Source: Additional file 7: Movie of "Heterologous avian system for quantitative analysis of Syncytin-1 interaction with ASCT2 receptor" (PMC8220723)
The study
The authors put the human membrane transporter ASCT2, a receptor for the placental protein Syncytin-1 (of retroviral origin), into chicken cells, which have no ASCT2 gene of their own, and build assays for how the two proteins interact.

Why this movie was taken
To follow live receptor-carrying cells after Syncytin-1 is introduced. Chicken DF-1 fibroblasts stably expressing human ASCT2 fused to AcGFP were transfected with a plasmid encoding Flag-tagged Syncytin-1 and dsRed; medium was changed 5 h after transfection. Top left: ASCT2-AcGFP (cyan in the merge). Bottom left: iRFP713, made from the same mRNA as the receptor and marking receptor-vector cells (red). Top right: dsRed, marking cells that express the Syncytin-1 plasmid (yellow). Bottom right: colour merge. In the three grey panels, darker means more signal. Spinning disc confocal, projections of 13 planes, one image every 20 min, 34 frames (about 11 h); no clock is printed. Contrast was adjusted non-linearly. Scale bar 10 µm.

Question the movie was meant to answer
How do the shape, arrangement and fluorescence of the cells change over time after the Syncytin-1 plasmid is introduced, and in which cells?

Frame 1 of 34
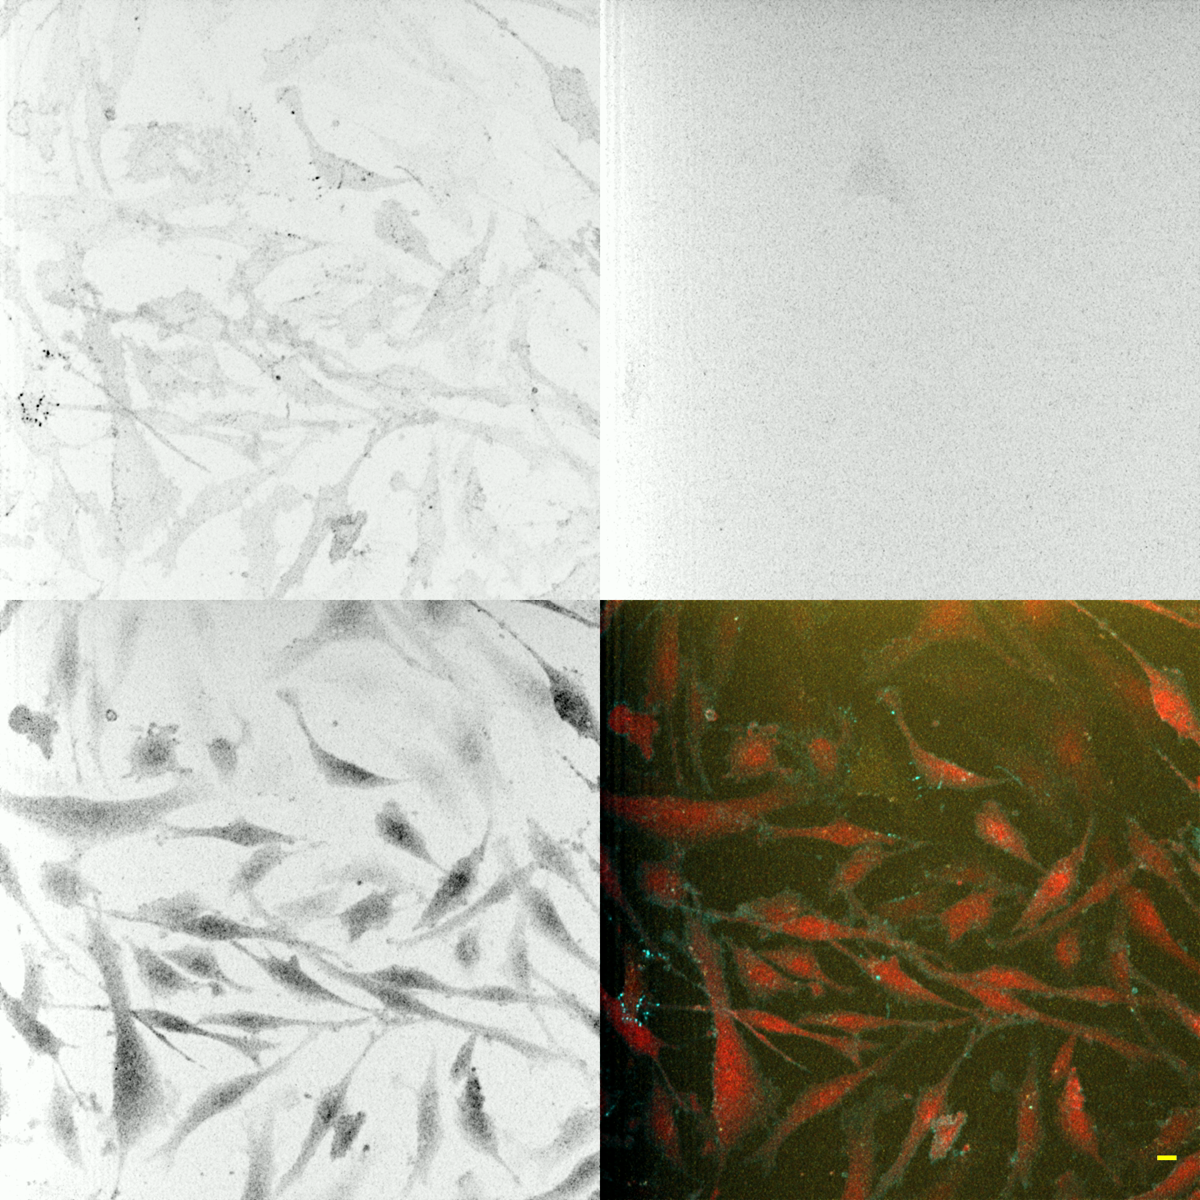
The cells are chicken DF-1 fibroblasts carrying human ASCT2, a sodium-dependent neutral amino acid exchanger that Syncytin-1 uses as its receptor. Syncytin-1 is a retroviral envelope protein that fuses trophoblasts in the human placenta. Once a transfected cell makes it and displays it on its surface, binding to ASCT2 on a neighbour should trigger its membrane-fusing subunit, merging the two cells and mixing their cytoplasms. Because chicken cells have no ASCT2 of their own, the added receptor can be tested on a clean background.

The population is still mostly individual, mononucleate-looking fibroblasts: spindle-shaped or spread, with long processes crossing and touching neighbours, so the contacts fusion would need already exist. Soluble iRFP713 fills the cell bodies at different levels, showing uneven vector expression. ASCT2-AcGFP is fainter and follows cell outlines and thin processes, as expected for a membrane protein, with intense puncta on a few cells, possibly endosomal or clustered receptor.

Plasmid expression has barely begun. DsRed is just detectable in two cells: one beside a spindle cell that has ASCT2 puncta on its near side, and a fainter one at the edge of the field, where the densest group of puncta lies. Puncta at both sources hint that Syncytin-1 is already engaging receptor, but one time point cannot separate this from ordinary endosomes. DsRed must mature before it fluoresces, so Syncytin-1 could also be present in cells that look negative.

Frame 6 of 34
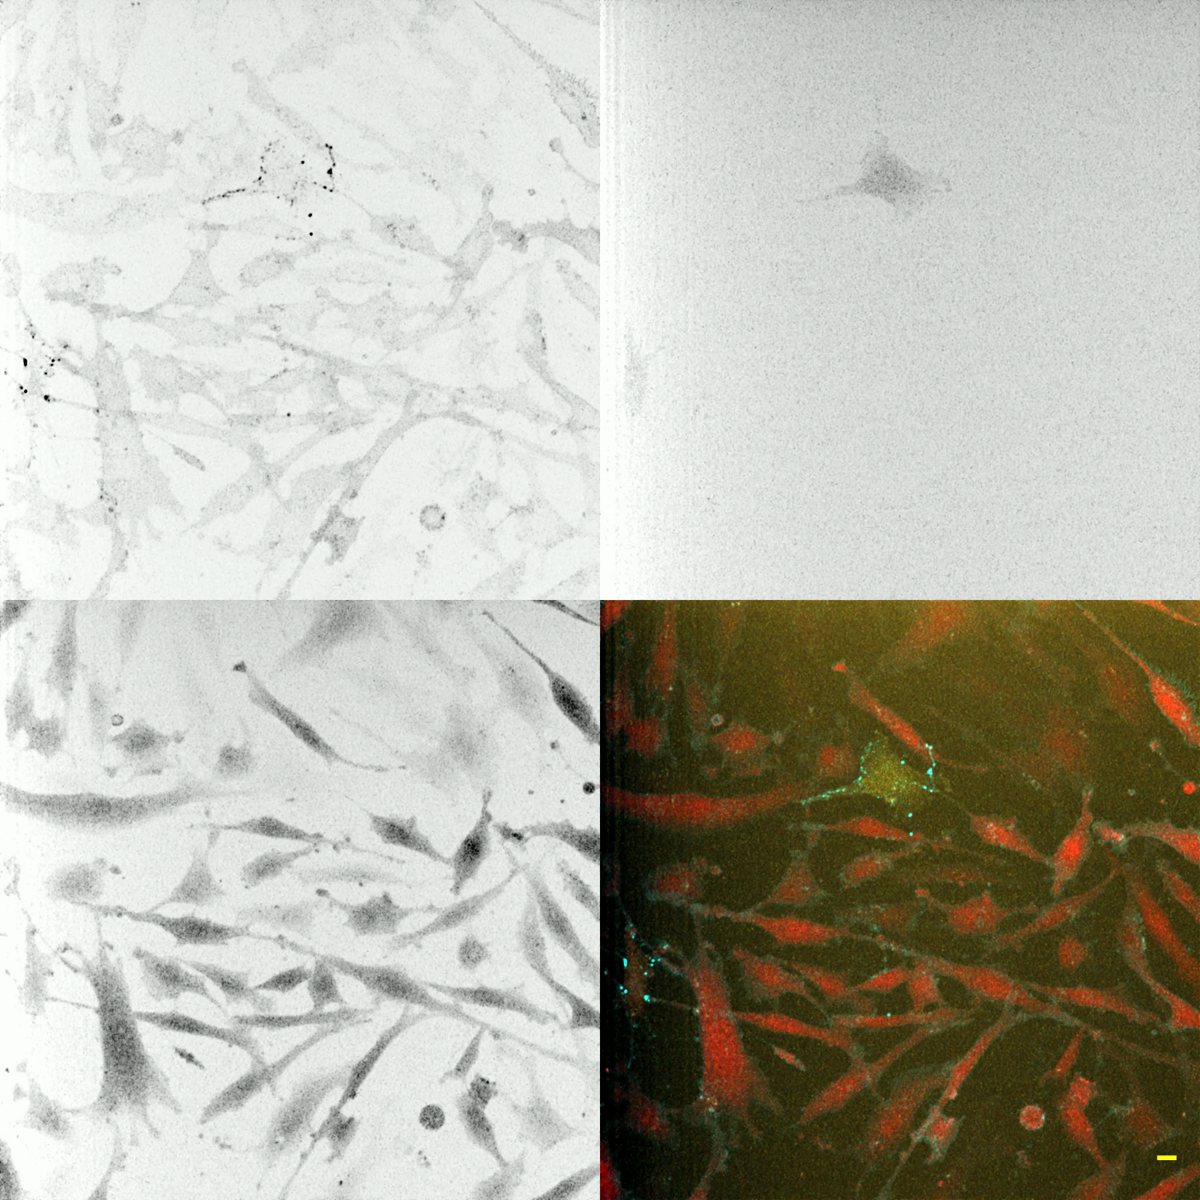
Syncytin-1 on the transfected cells is probably capturing and clustering ASCT2 from their neighbours, a step before fusion. As dsRed strengthens in the brighter cell, intense ASCT2-AcGFP puncta gather along its margin, on a process and where it meets the iRFP713-positive spindle cell. The dsRed cell has little or no iRFP713, so it probably makes little receptor itself, and much of the clustered ASCT2 likely belongs to touching cells or was pulled from them.

The second, fainter dsRed cell also brightens, roughly doubling over its surroundings while ASCT2 puncta stay concentrated on it and on its thin connections to neighbours. Clusters that follow both expressing cells make Syncytin-1 contact a likelier explanation than ordinary endosomes, and at both sources clustering is visible before much dsRed has matured.

Fusion is not evident: iRFP713 has not filled the brighter dsRed cell, nor has dsRed spread into its neighbours. Elsewhere, one cell rounds up, becomes lobed and respreads as what look like two daughters, and another has just rounded, so untransfected cells probably keep dividing.

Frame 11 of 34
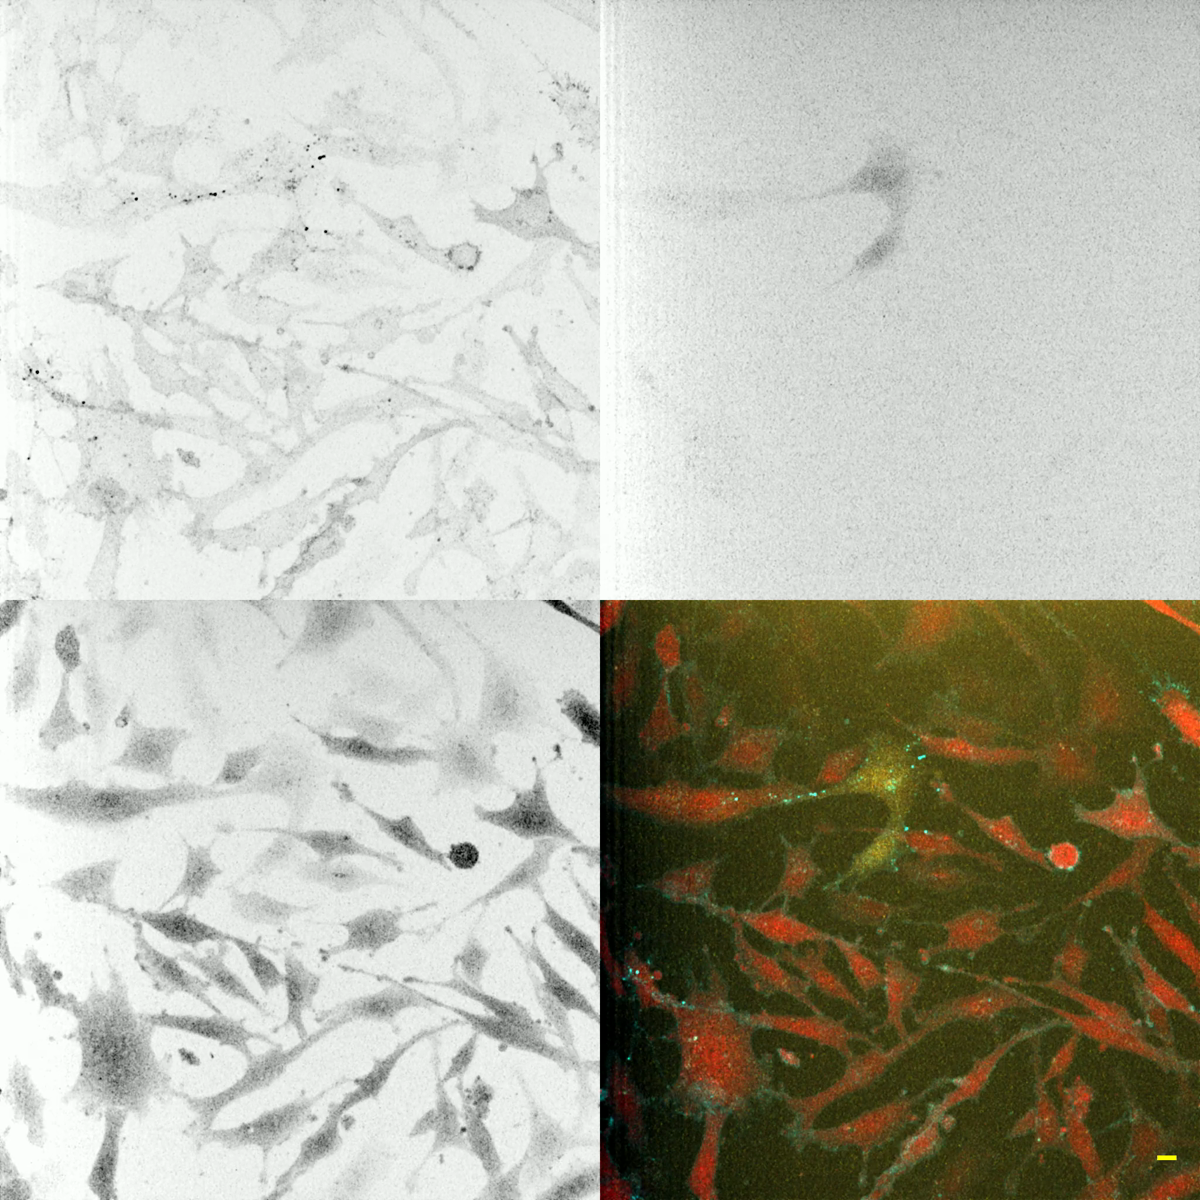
Both Syncytin-1 cells have probably begun fusing with neighbours, with cytoplasm now passing between cells. Around the brighter one, dsRed first appears faintly in a cell just below it, brightens there within about 20 min, and then a broad dsRed-filled bridge joins the two. Transfer fits this better than new expression, because the recipient lights up much faster than the donor did and ASCT2 puncta mark the thin connection beforehand. By the end, faint dsRed also runs into the long iRFP713-positive cell on the other side, along the process where ASCT2 had clustered. iRFP713 remains concentrated in that cell's body, with only a faint haze in the donor, so mixing there is probably just starting.

The second source empties into its neighbour in the last 20 min. It had brightened steadily, with an ASCT2-studded process leading to the large iRFP713 cell; its dsRed now drops to about a quarter, dsRed appears throughout that large cell, and iRFP713 rises in the source. Exchange in both directions in one step is strong evidence for fusion. Dilution into the bigger cytoplasm explains why dsRed looks so faint there.

An unlabelled-by-dsRed neighbour rounds up, probably for mitosis.

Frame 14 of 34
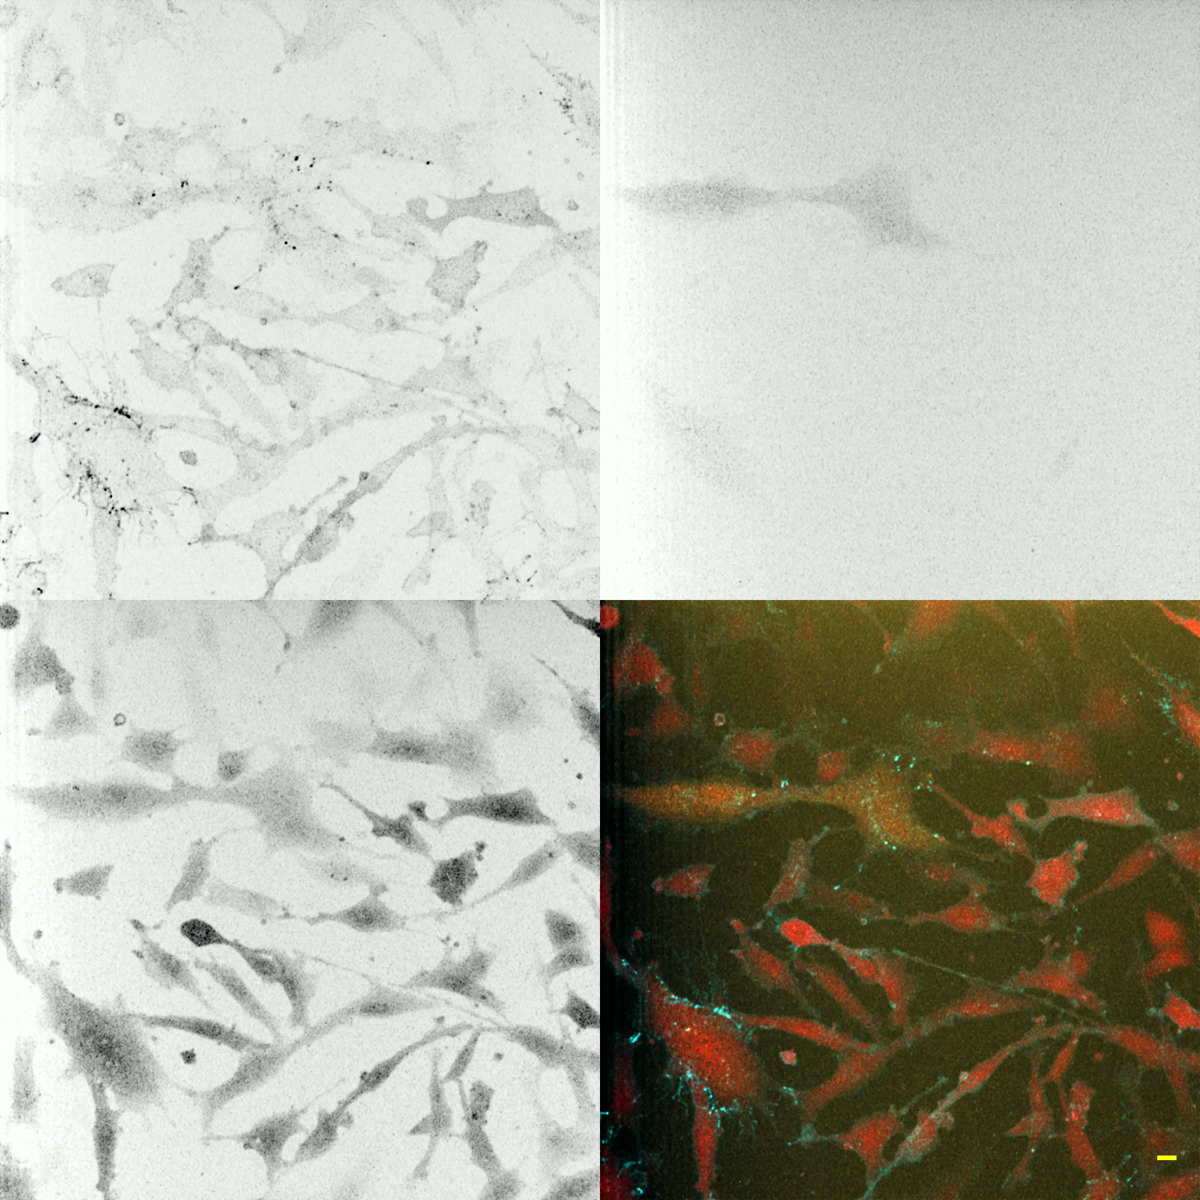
Fusion now pools the contents of several cells into one syncytium. Within 20 min of the first trace, dsRed fills the long iRFP713-positive cell while fading in the donor, and iRFP713 rises in the donor. This two-way mixing is much stronger evidence for open cytoplasmic continuity than one-way dsRed spread. About 20 min later, the small iRFP713 spindle touching the donor at an ASCT2 cluster turns dsRed-positive. By the end its separate outline is lost in a broad shared body, and the first recipient's arm has probably been drawn in. ASCT2 puncta now lie scattered over this body and at its remaining contacts.

The second centre completes its merger in the same way: the small source cell loses its own outline and is drawn into one end of the large iRFP713 cell, which keeps faint, even dsRed. ASCT2 clusters then multiply along its edges and fine processes, densely where it meets an iRFP713 spindle on one side and another beneath it. The fused body has probably acquired surface Syncytin-1 and now engages receptor on new neighbours.

The previously rounded cell blebs and respreads without clearly resolved daughters, so mitosis is uncertain there; another rounds and becomes two bodies, probably by dividing.

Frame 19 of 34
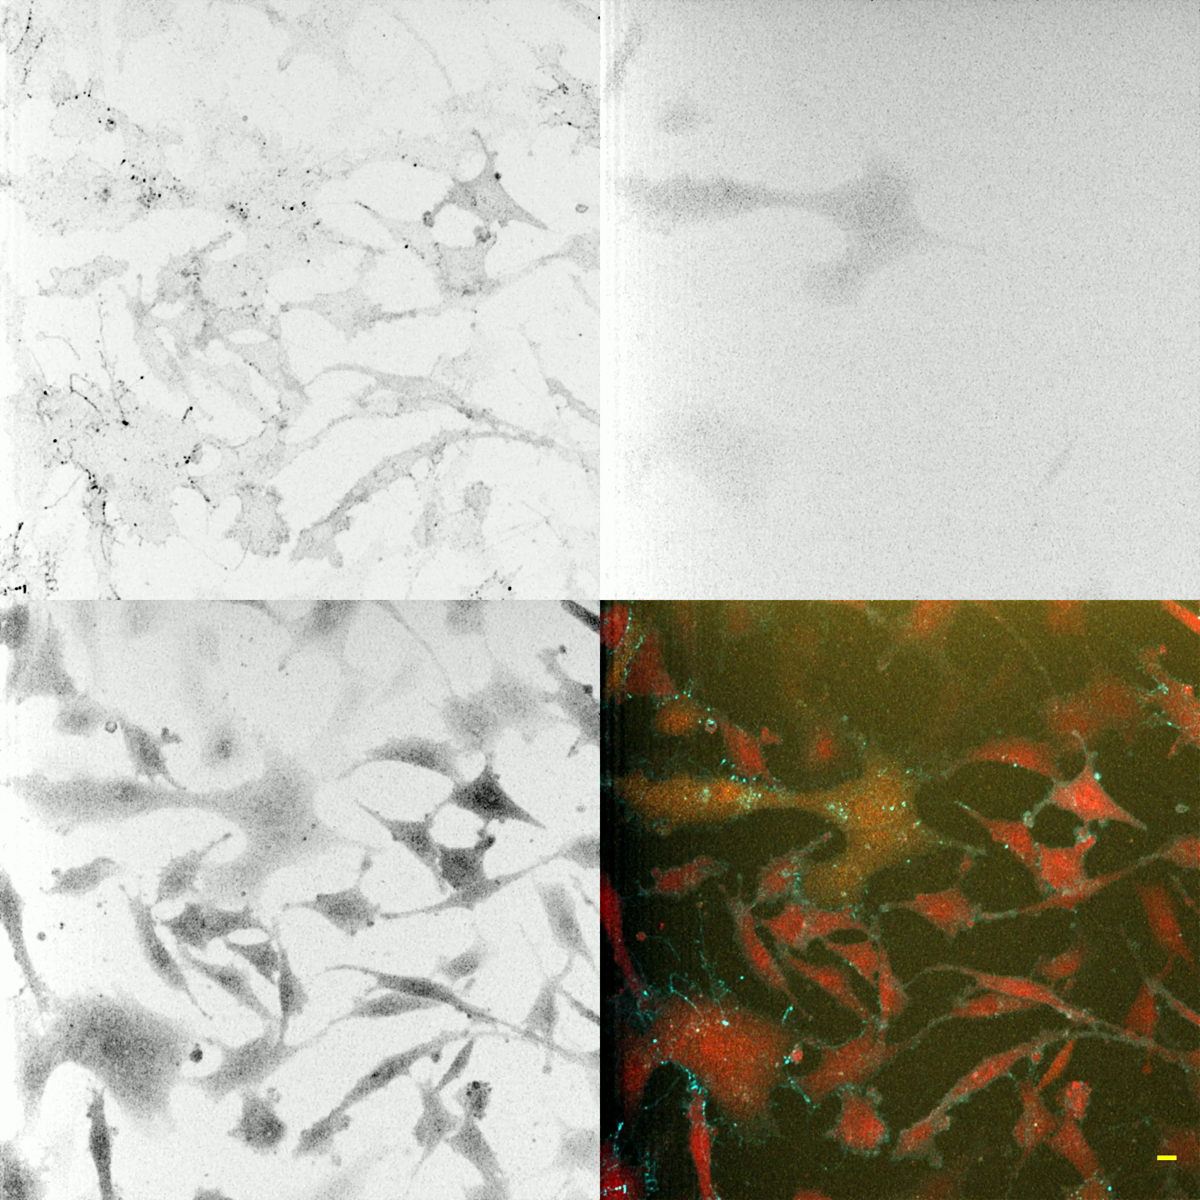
Both fusion centres absorb several neighbours in under two hours. ASCT2 puncta pile up between the main syncytium and a dim iRFP713 cell above it; within 20 min that cell holds as much dsRed as the syncytium and is joined to it. In the next 20 min dsRed also reaches two dim iRFP713 cells below, one lined by puncta along its contact, the other first joined by a narrow neck and then by a broad arm. Because separate cell bodies lay at each place beforehand, fusion explains these lobes better than extension of the syncytium.

The second syncytium loses its boundary with the iRFP713 spindle beside it, where a dense ASCT2 row had formed, and that spindle's concentrated iRFP713 thins out into a shared shoulder. In the last step a separate iRFP713 cell on its other side, also touching ASCT2 clusters, is joined by a broad arm and becomes faintly dsRed-positive, so the body widens abruptly. The dense spindle beneath stays distinct despite touching ASCT2 clusters, so clustering does not guarantee prompt fusion.

A small iRFP713 cell above the main syncytium's long arm also becomes dsRed-positive beside fresh puncta, as does another cell near it at the edge of the field. Without a visible bridge, their dsRed source is uncertain. Away from the syncytia, a rounded cell splits into two blebbing bodies that respread, so unfused cells still divide.

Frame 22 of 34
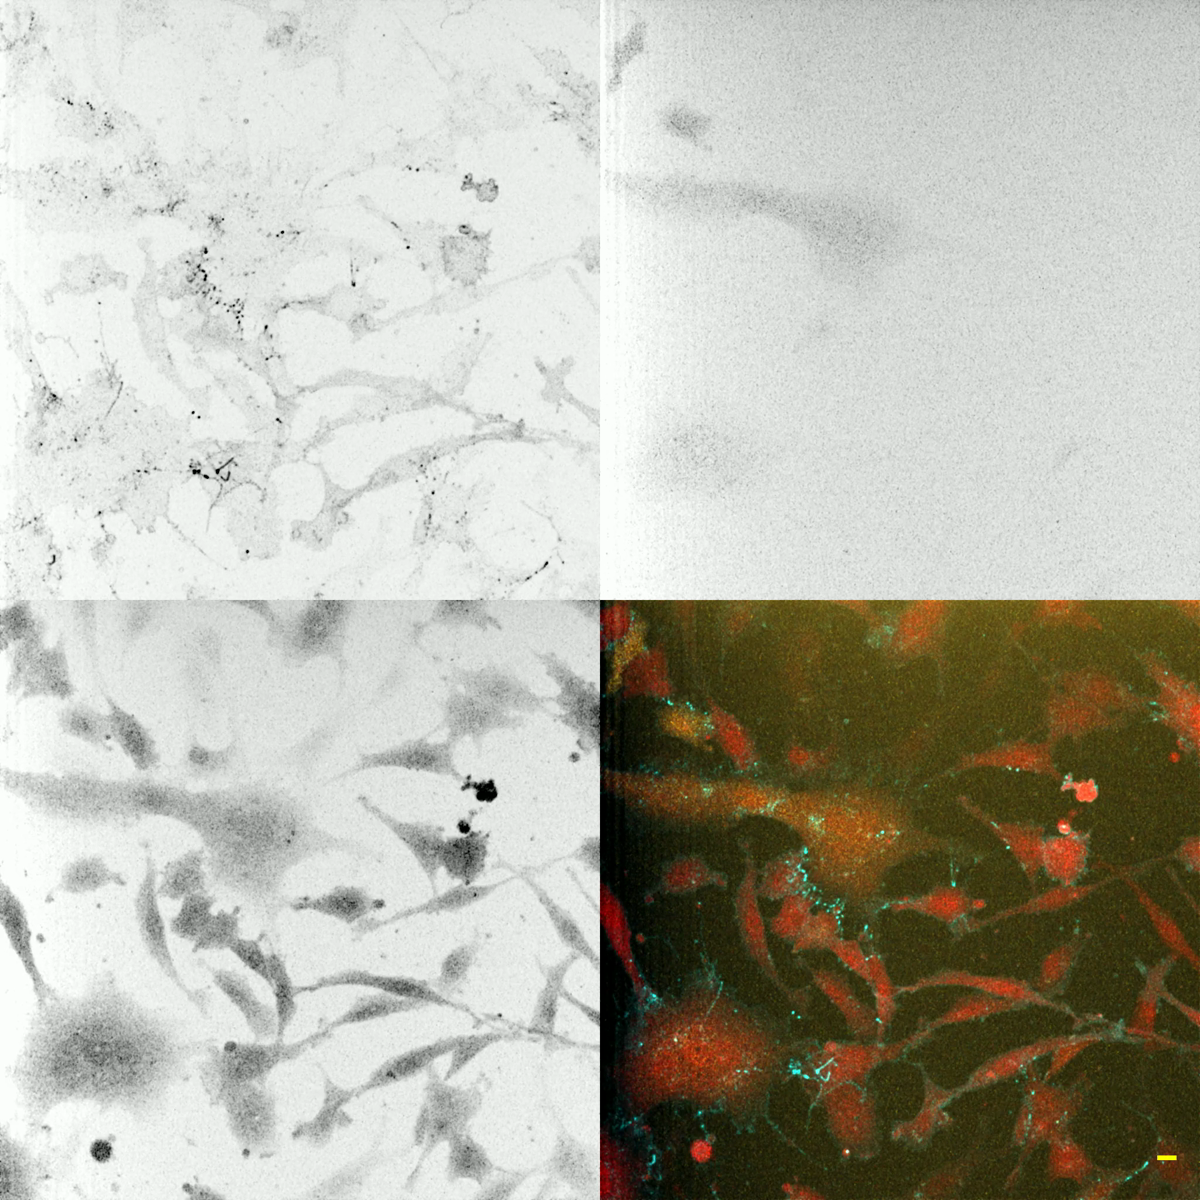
The main syncytium is now remodelling while it engages its next neighbours. It draws its lower arm back into a broad body, while its neck thickens and iRFP713 evens out along it, consistent with continued mixing and cytoskeletal contraction. Step by step, ASCT2 puncta build a dense row where the iRFP713 cells below meet it. Syncytin-1 on the syncytium is probably capturing their receptors. Most of these cells remain dsRed-negative, but in the last frame one of them, directly under the row, shows its first faint dsRed, so engagement may be passing into fusion there about 20 to 40 min after the row formed.

The second syncytium draws in the arm gained from the cell it absorbed on its far side and rounds into one mass, as a fused body would when its cortex contracts. Elongated ASCT2 clusters gather at its next neighbour. The dense spindle beneath, long engaged but unfused, shortens and then rounds off, whether dividing or dying.

The small dsRed cell above the long arm brightens without a bridge, favouring its own plasmid expression.

Away from the syncytia, a dsRed-negative stellate cell rounds up within 20 min, its ASCT2 concentrated into a bright rim, then becomes unequal, blebbing bodies. Dividing cells elsewhere in this culture bleb in the same way, so division or transient blebbing is as plausible as apoptosis.

